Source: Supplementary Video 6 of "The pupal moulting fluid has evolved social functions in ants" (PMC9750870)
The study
The authors ask how adults, larvae and pupae of an ant colony interact, and whether pupae take part. They work mainly with the clonal raider ant Ooceraea biroi, rearing pupae alone or with nestmates, and then examine species from other ant subfamilies.

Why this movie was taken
It belongs to the comparison across species. It shows laboratory colonies of Nylanderia flavipes (subfamily Formicinae) and Solenopsis invicta (subfamily Myrmicinae), with adults and brood that includes pupae and larvae. A title card names N. flavipes at the start; the last usable frame carries no label, and we assume it is from the S. invicta part. In the N. flavipes colony, external food was stained with blue food dye, so blue marks that food and any animal that has eaten it. No genetic marker is used. Colonies were kept in boxes with plaster floors. Frame interval, playback speed and scale are not given.

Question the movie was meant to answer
Where in the nest are larvae of different ages found, what are they in contact with, and which of them, if any, receive the dyed food?

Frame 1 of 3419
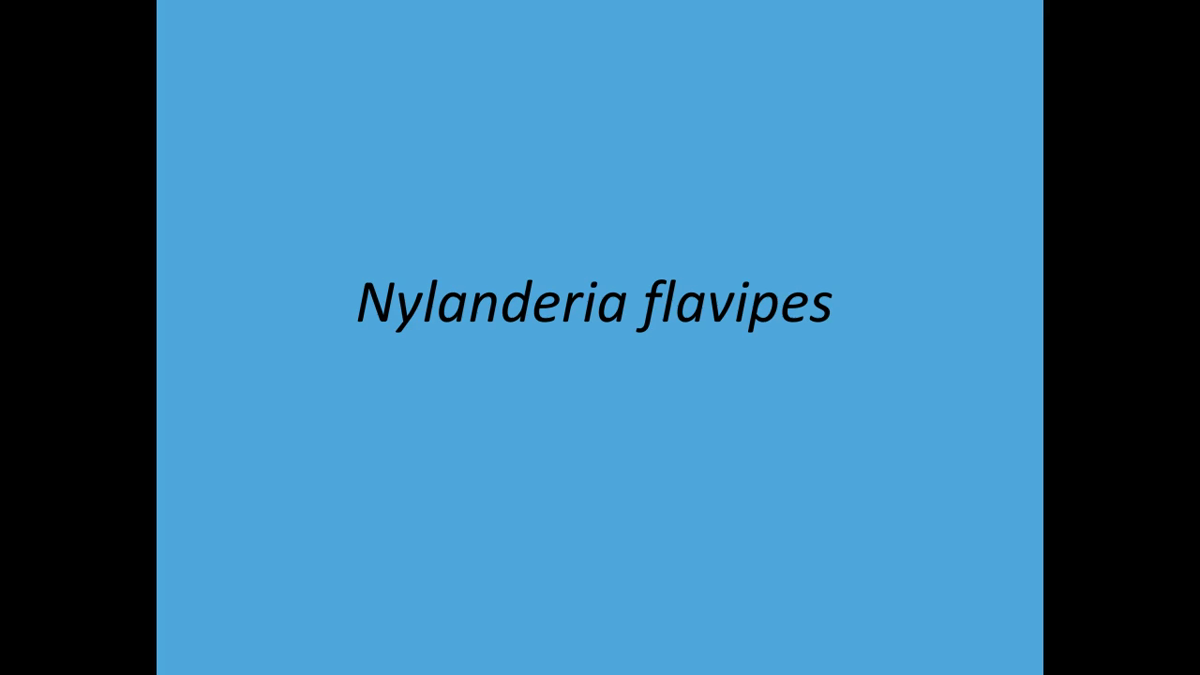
The system is an ant colony, in which workers move food among nestmates and tend brood that cannot forage. In formicine ants such as Nylanderia flavipes, foragers typically carry liquid in the crop, a storage stomach, and regurgitate it to other adults and to larvae. Larvae are the growing stage, and their midgut is closed off from the hindgut until the end of larval life, so dyed food should accumulate there and show through the thin body wall. Pupae do not eat; they rebuild the body inside a cuticle while workers groom and move them.

The dye therefore tests which larvae receive external food, directly or through workers. An undyed larva could be unfed, recently hatched, or fed from another source, such as trophic eggs, worker gland secretions or, speculatively, fluid released by pupae. Moulting fluid, which insects secrete between old and new cuticle, is one candidate. Larval age, contact partner and gut dye thus need to be read together, although absence of dye alone cannot identify another food.

This frame is only a title card naming the species, and its background is not dye signal. No adults or brood are visible yet, so the colony's starting arrangement and feeding state remain unknown.

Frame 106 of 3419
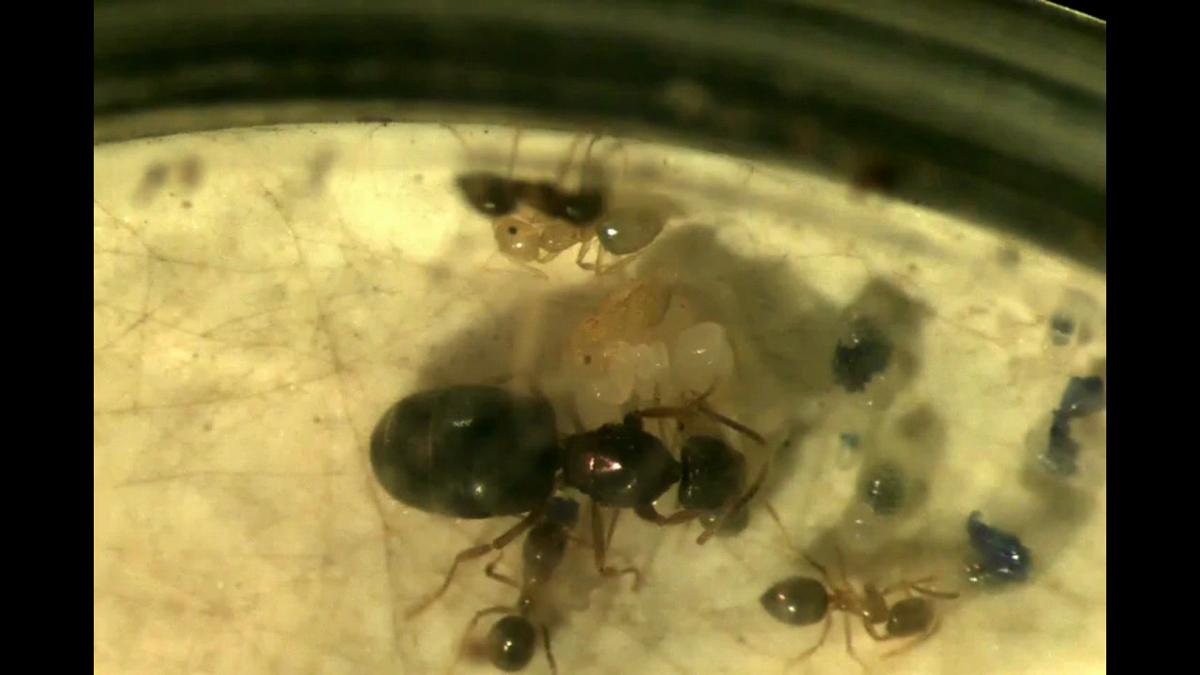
The colony now comes into view as a small group: a queen, much larger and darker than the others, with a few workers and one compact brood pile against her thorax and forelegs. Clustering brood lets few nurses groom and guard it, and brings young and older stages into contact. One pale nurse lies under the queen's head, its gaster showing on one side and its face turned into the pile on the other. The pile holds several translucent white bodies, probably larvae, and a larger tan body, with a dark spot that may be a pupa's pigmented eye. If so, larvae and pupa are touching, but I cannot assign larval ages yet.

A pale adult with a dark eye near the wall is probably a callow, newly emerged with its cuticle still untanned, suggesting that brood has recently completed development here.

Dyed food, or bodies holding it, lies in several places away from the pile, with a worker close to one. The worker beside the queen's waist also has an angular, dye-tinted piece at its mouthparts, probably food it is holding. No larva in the pile shows clear gut dye, though the pile is blurred, and no feeding or transfer is visible.

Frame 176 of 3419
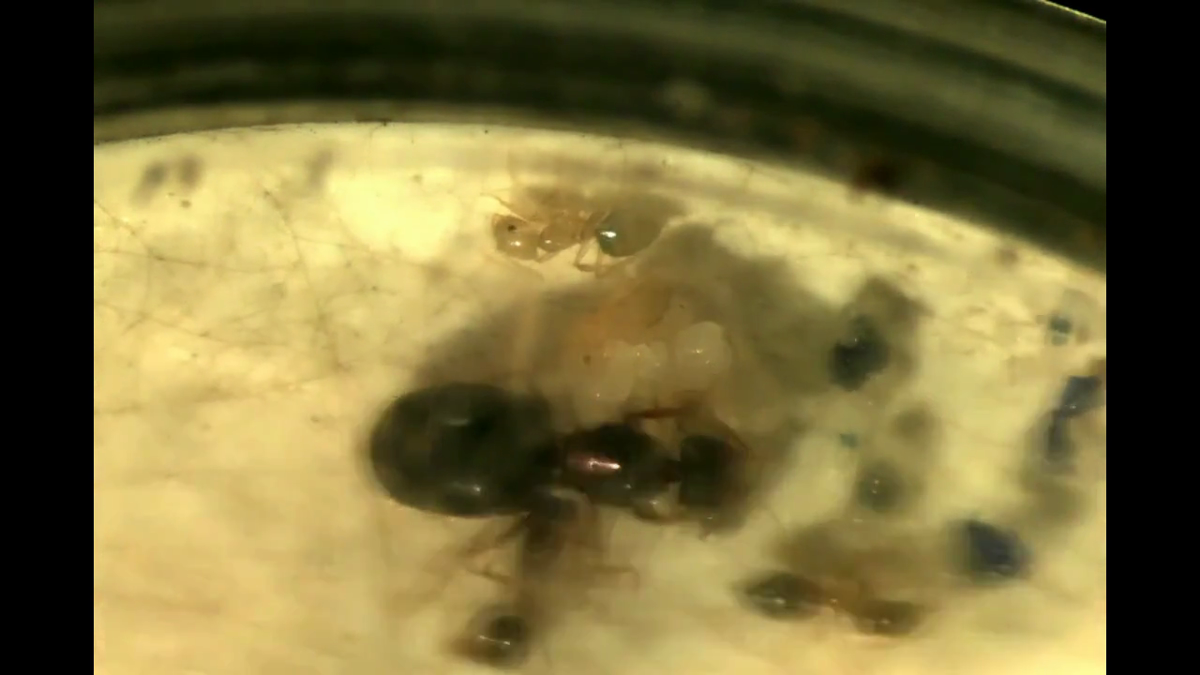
The colony divides into one active worker and a nearly stationary group around the queen. A dark worker walks along the wall, past the callow, and leaves view on the side where dyed food lies. It makes no visible stop at the brood and performs no clear mouth-to-mouth transfer. It may be patrolling or heading to food, but its path alone cannot tell us which.

The queen, the worker beside her and the worker near the food hold their places, and the larvae and presumed pupa stay in the same cluster, so their contact is sustained here rather than a passing touch. The pale larvae still show no clear dye. The callow's gaster looks grey-blue through its pale cuticle, which could mean dyed food in its crop, though normal gaster pigment could look similar.

The late softening of the queen and workers is a focus change, so it says nothing about feeding.

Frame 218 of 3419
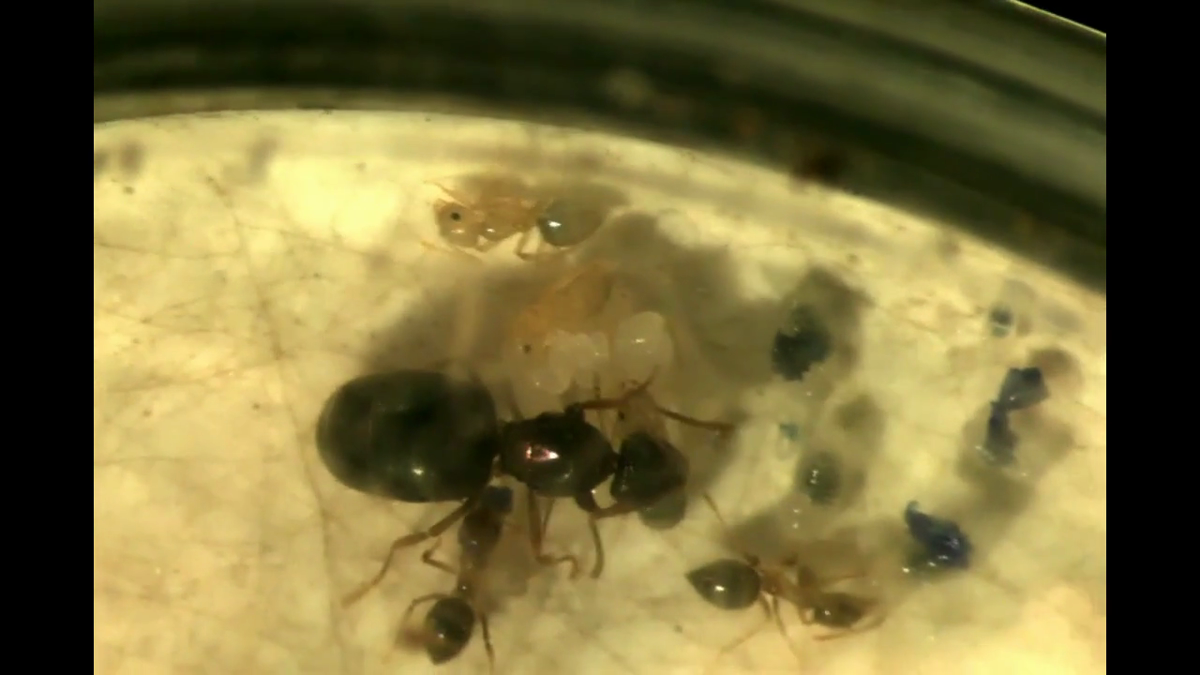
The queen is sensing her surroundings while the group stays settled. She sweeps an antenna out toward the gaster of the worker near the food, then draws it back, and near the end she extends the antenna on the brood side too. Ant antennae smell and touch at close range, so she is probably sampling that nestmate or the air and floor nearby, but no food exchange follows.

The worker beside her keeps its head against her waist with the dye-tinted piece still at its mouthparts. It is probably holding or chewing solid food there; it could later offer juice from it to her, but its mouthparts are not at hers. The worker near the food faces away from the queen and does not visibly carry or eat any food. The pale nurse under the queen's head does not leave the brood.

Sharper focus shows the larvae better: several whitish, rounded bodies, unequal in size, pressed against the presumed pupa. None has an obvious dye-filled gut, which makes recent heavy feeding on dyed food less likely for those in view, though hidden larvae and traces remain possible. The callow still looks grey-blue in the gaster, and this remains ambiguous.

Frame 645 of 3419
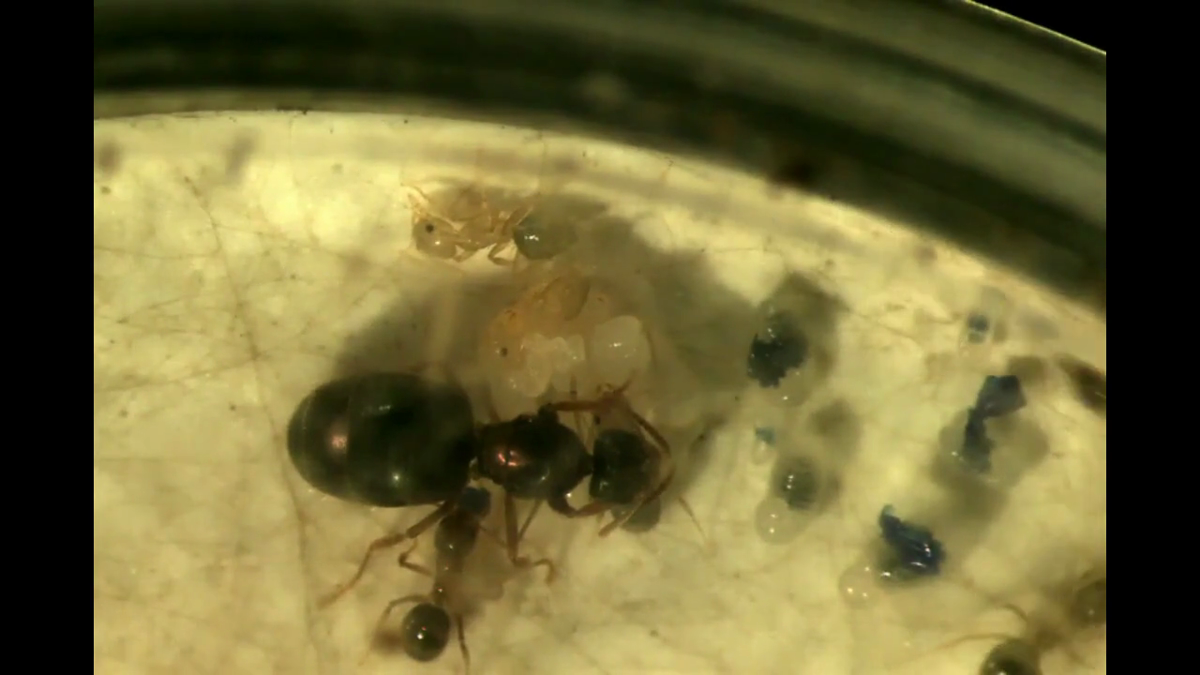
The colony keeps its division between a settled core and workers that roam, but the roaming worker now checks a nestmate. A dark worker enters from behind the queen's gaster, goes straight to the callow and faces it head to head with its antennae over the callow's head, then turns away, climbs along the wall past it and continues toward the food side, where a dark body, probably the same ant, sits at the edge of view. The meeting is probably recognition by touch and smell; it is too brief and blurred to show food passing between them. The callow stays in place, moving mainly its head and appendages, perhaps because its cuticle is still soft. The worker makes no visible stop at the brood.

The worker near the food repeatedly reaches a thin appendage, probably an antenna, to the edge of a dyed mass, then turns and leaves, and is now probably the ant partly in view at the margin. Its mouthparts do not reach the food.

The queen draws her antenna in and keeps her forelegs beside the brood, while the attending worker keeps its head and the dyed piece at her waist. The larvae remain pressed against the presumed pupa and whitish, with no obvious gut dye. Sustained contact would allow them to take pupal fluid, but no drinking is visible.

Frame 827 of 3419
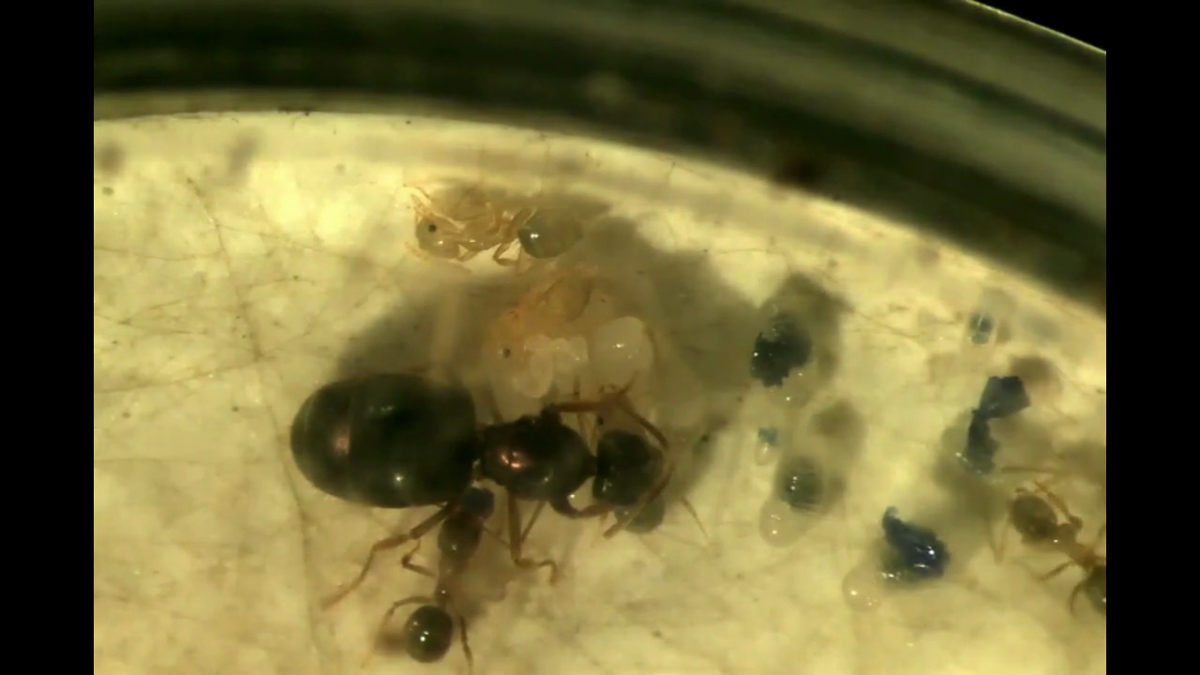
A worker beside the dyed food turns from the margin and explores it with its antennae, so the food side is now being actively inspected. Its gaster shows first, then an elbowed antenna, and finally the head comes back into view facing the food, with one antenna stretched to the nearest dyed mass. That mass lies against a pale, translucent rounded body, so the ant may be inspecting a larva bearing food rather than food alone. Ants recognise both food and brood mainly by smell and touch through the antennae, so this is probably assessment before feeding or tending, but its mouthparts stay clear and no drinking is visible. The wall-side ant has left view, and I cannot be sure which of the two this is.

The queen, her attendant with its dyed piece, the callow and the brood barely move. The larvae stay against the presumed pupa without obvious gut dye, and nothing here links them to the food. A few small dyed bodies nearby have translucent rounded ends, and one looks banded. They could be moist fragments, but dye-fed larvae outside the pile cannot be excluded.

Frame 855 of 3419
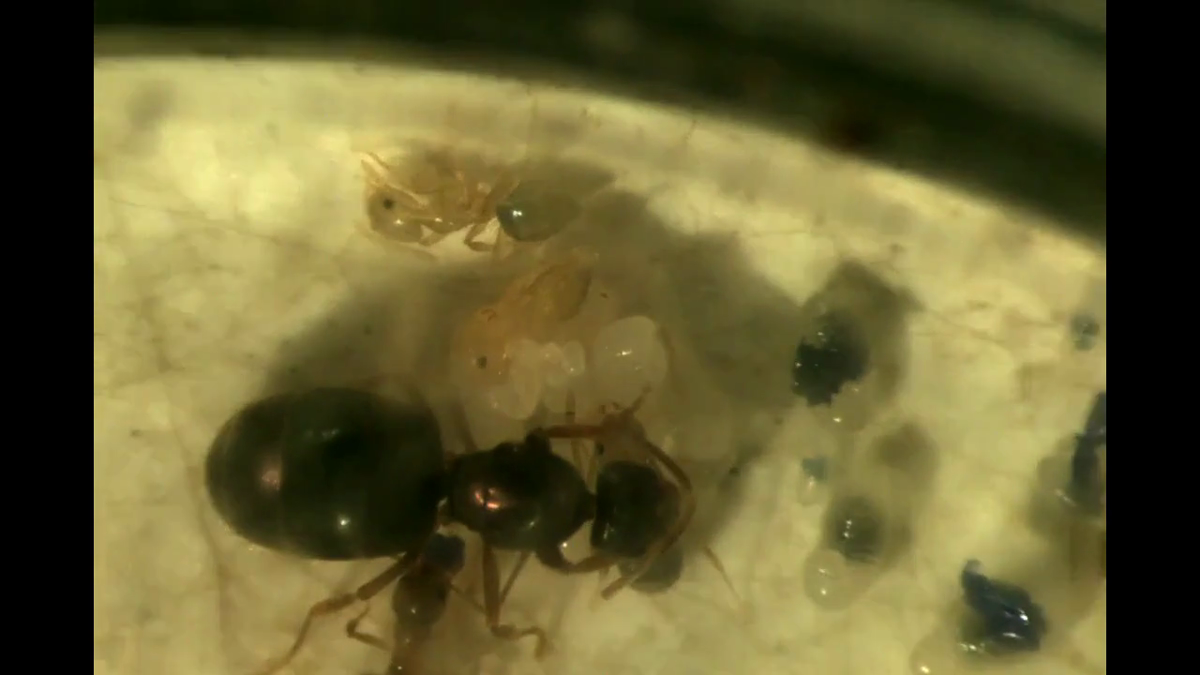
The nest core stays at rest: the queen keeps her forelegs around the brood, her attendant's head remains at her waist, and the callow holds its place. The view is magnifying, so the attendant's gaster and the worker at the food leave it without necessarily having moved, and the outcome of that worker's inspection is unknown.

The closer view strengthens the reading of a pupa, with a dark eye and folded tan body. Several small whitish bodies lie beside its head, with a larger rounded one next to them. These are probably young larvae, though the smallest, smooth ovals could be eggs. None shows dye, and no mouthparts are visible to indicate drinking.

Away from the pile, several dyed masses each adjoin a clear, glistening rounded end. That repeated pairing fits larvae with dye-filled midguts, perhaps older ones, but wet food remains possible because some masses look jagged and none visibly moves.

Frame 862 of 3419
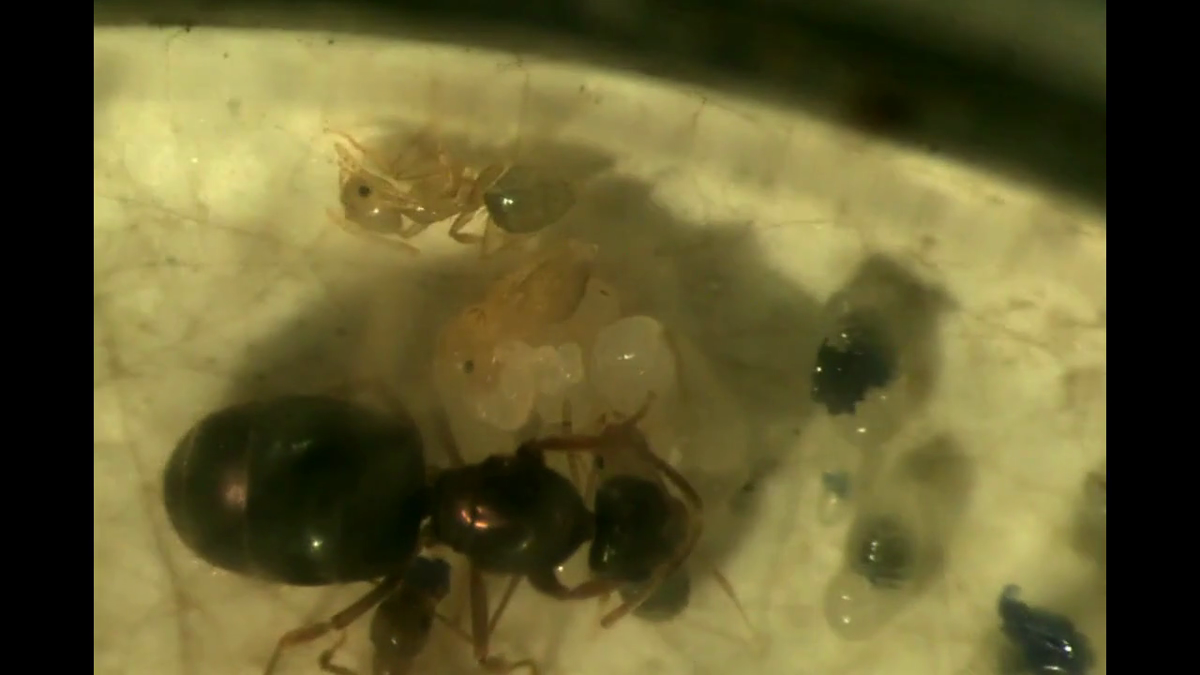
The colony remains at rest, and the magnifying view accounts for the apparent spreading of its members. The queen still holds her forelegs around the brood, with the attendant's head at her waist, and the callow keeps its pose. Young larvae, or eggs in the case of the smallest ovals, still press against the pupa's head without visible dye.

The sharper view suggests that the dyed bodies are not all alike. The largest has a ragged, stepped edge, unlike the smooth outline expected of a larval midgut, so it is probably food, perhaps lying on or beside a moist body. A smaller one has softer, banded dye next to a smooth, clear, rounded end, which better fits an older larva with dye inside its gut. If so, the dyed larva lies outside the pile while undyed young touch the pupa. Without movement or a visible head, this remains tentative.

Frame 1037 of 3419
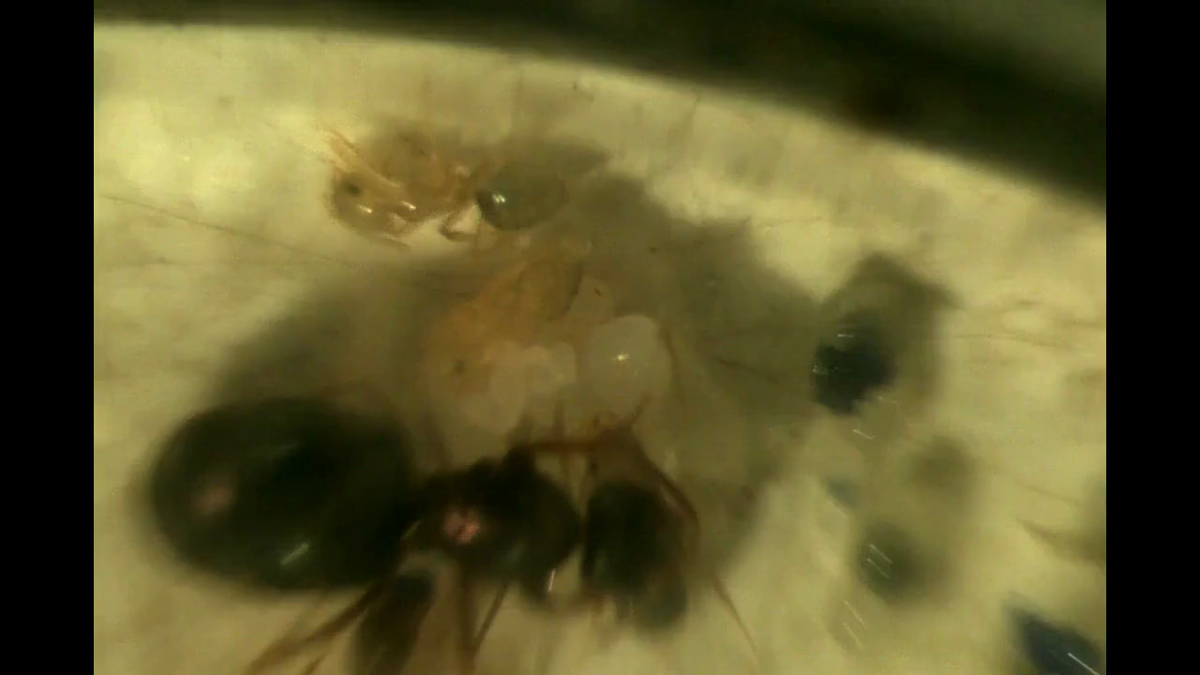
The nest core stays at rest, and the nurse tucked under the queen's head is now recognisable: its face with a dark eye points into the pile, and its spread mandibles sit against a translucent body among the young. It may be holding, licking or exchanging liquid with brood, or merely resting, since the mandibles do not visibly work. The queen keeps her forelegs beside the brood, her attendant stays at her waist with the angular dyed piece at its mouthparts, and the callow holds its pose by the wall. The undyed young stay pressed against the pupa's head throughout, which strengthens the case for lasting contact but shows no drinking or release of pupal fluid. The late blur and outward spread come from refocusing and magnification, not from the ants moving.

The dyed bodies outside the pile also stay put, and no worker is seen feeding or carrying them. Stillness does not settle their identity, because ant larvae are legless and can lie quiet between feedings. The largest has steady glints beyond its ragged dyed mass, as a smooth, moist body surface would give, so it may be solid food lying against a larva.

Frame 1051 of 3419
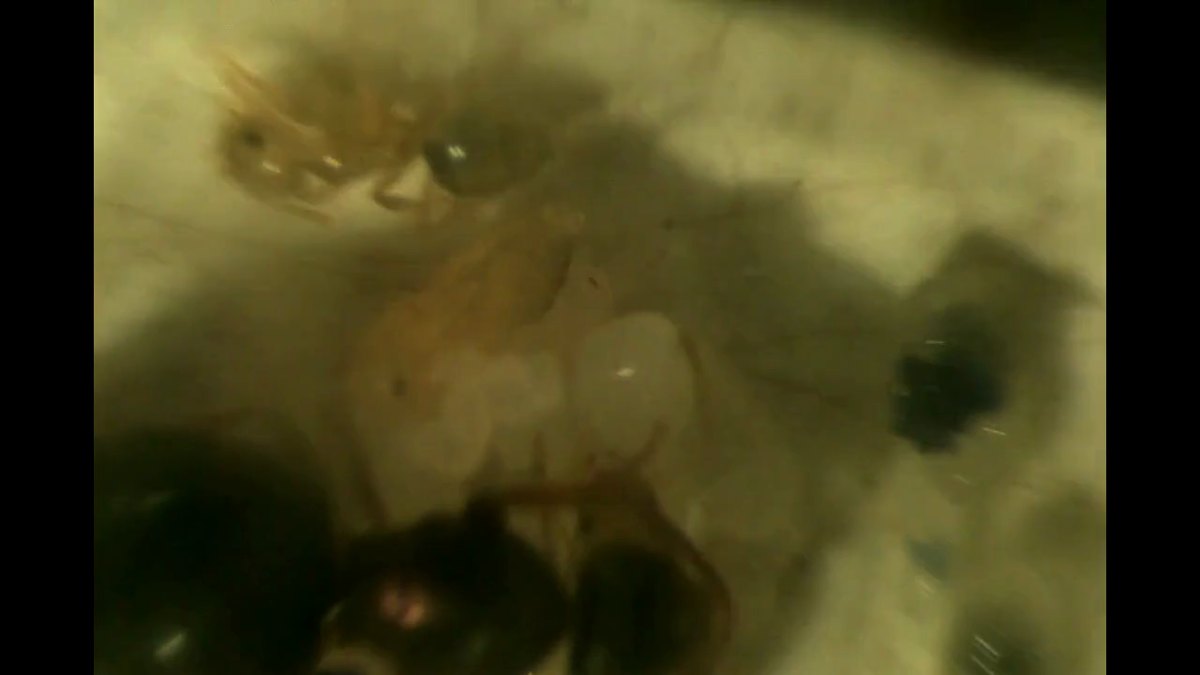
The colony shows no clear behavioural change over this short interval; the outward shift of its members is the view magnifying again. A clawed foot, probably from the queen's foreleg, rests at the larger rounded larva, and a second thin, curved appendage lies along its far side without moving. Resting contact of this kind could let adults notice the larva stirring, but nobody visibly licks or feeds it. The nurse's face stays among the young beneath the queen's foreleg.

The closer view helps compare the brood. The rounded larva is clearly bigger than the bodies against the pupa's head, yet it too is evenly whitish, without a dark midgut. Lack of dye in this pile is therefore not limited to its smallest members, although I cannot assign exact ages. Another small pale body beside the pupa bears a dark speck, which could be larval mouthparts or debris; no drinking is visible.

Outside the pile, the largest dyed mass keeps its uneven outline and glints, so no gut contraction or feeding is detectable, and its identity stays open.

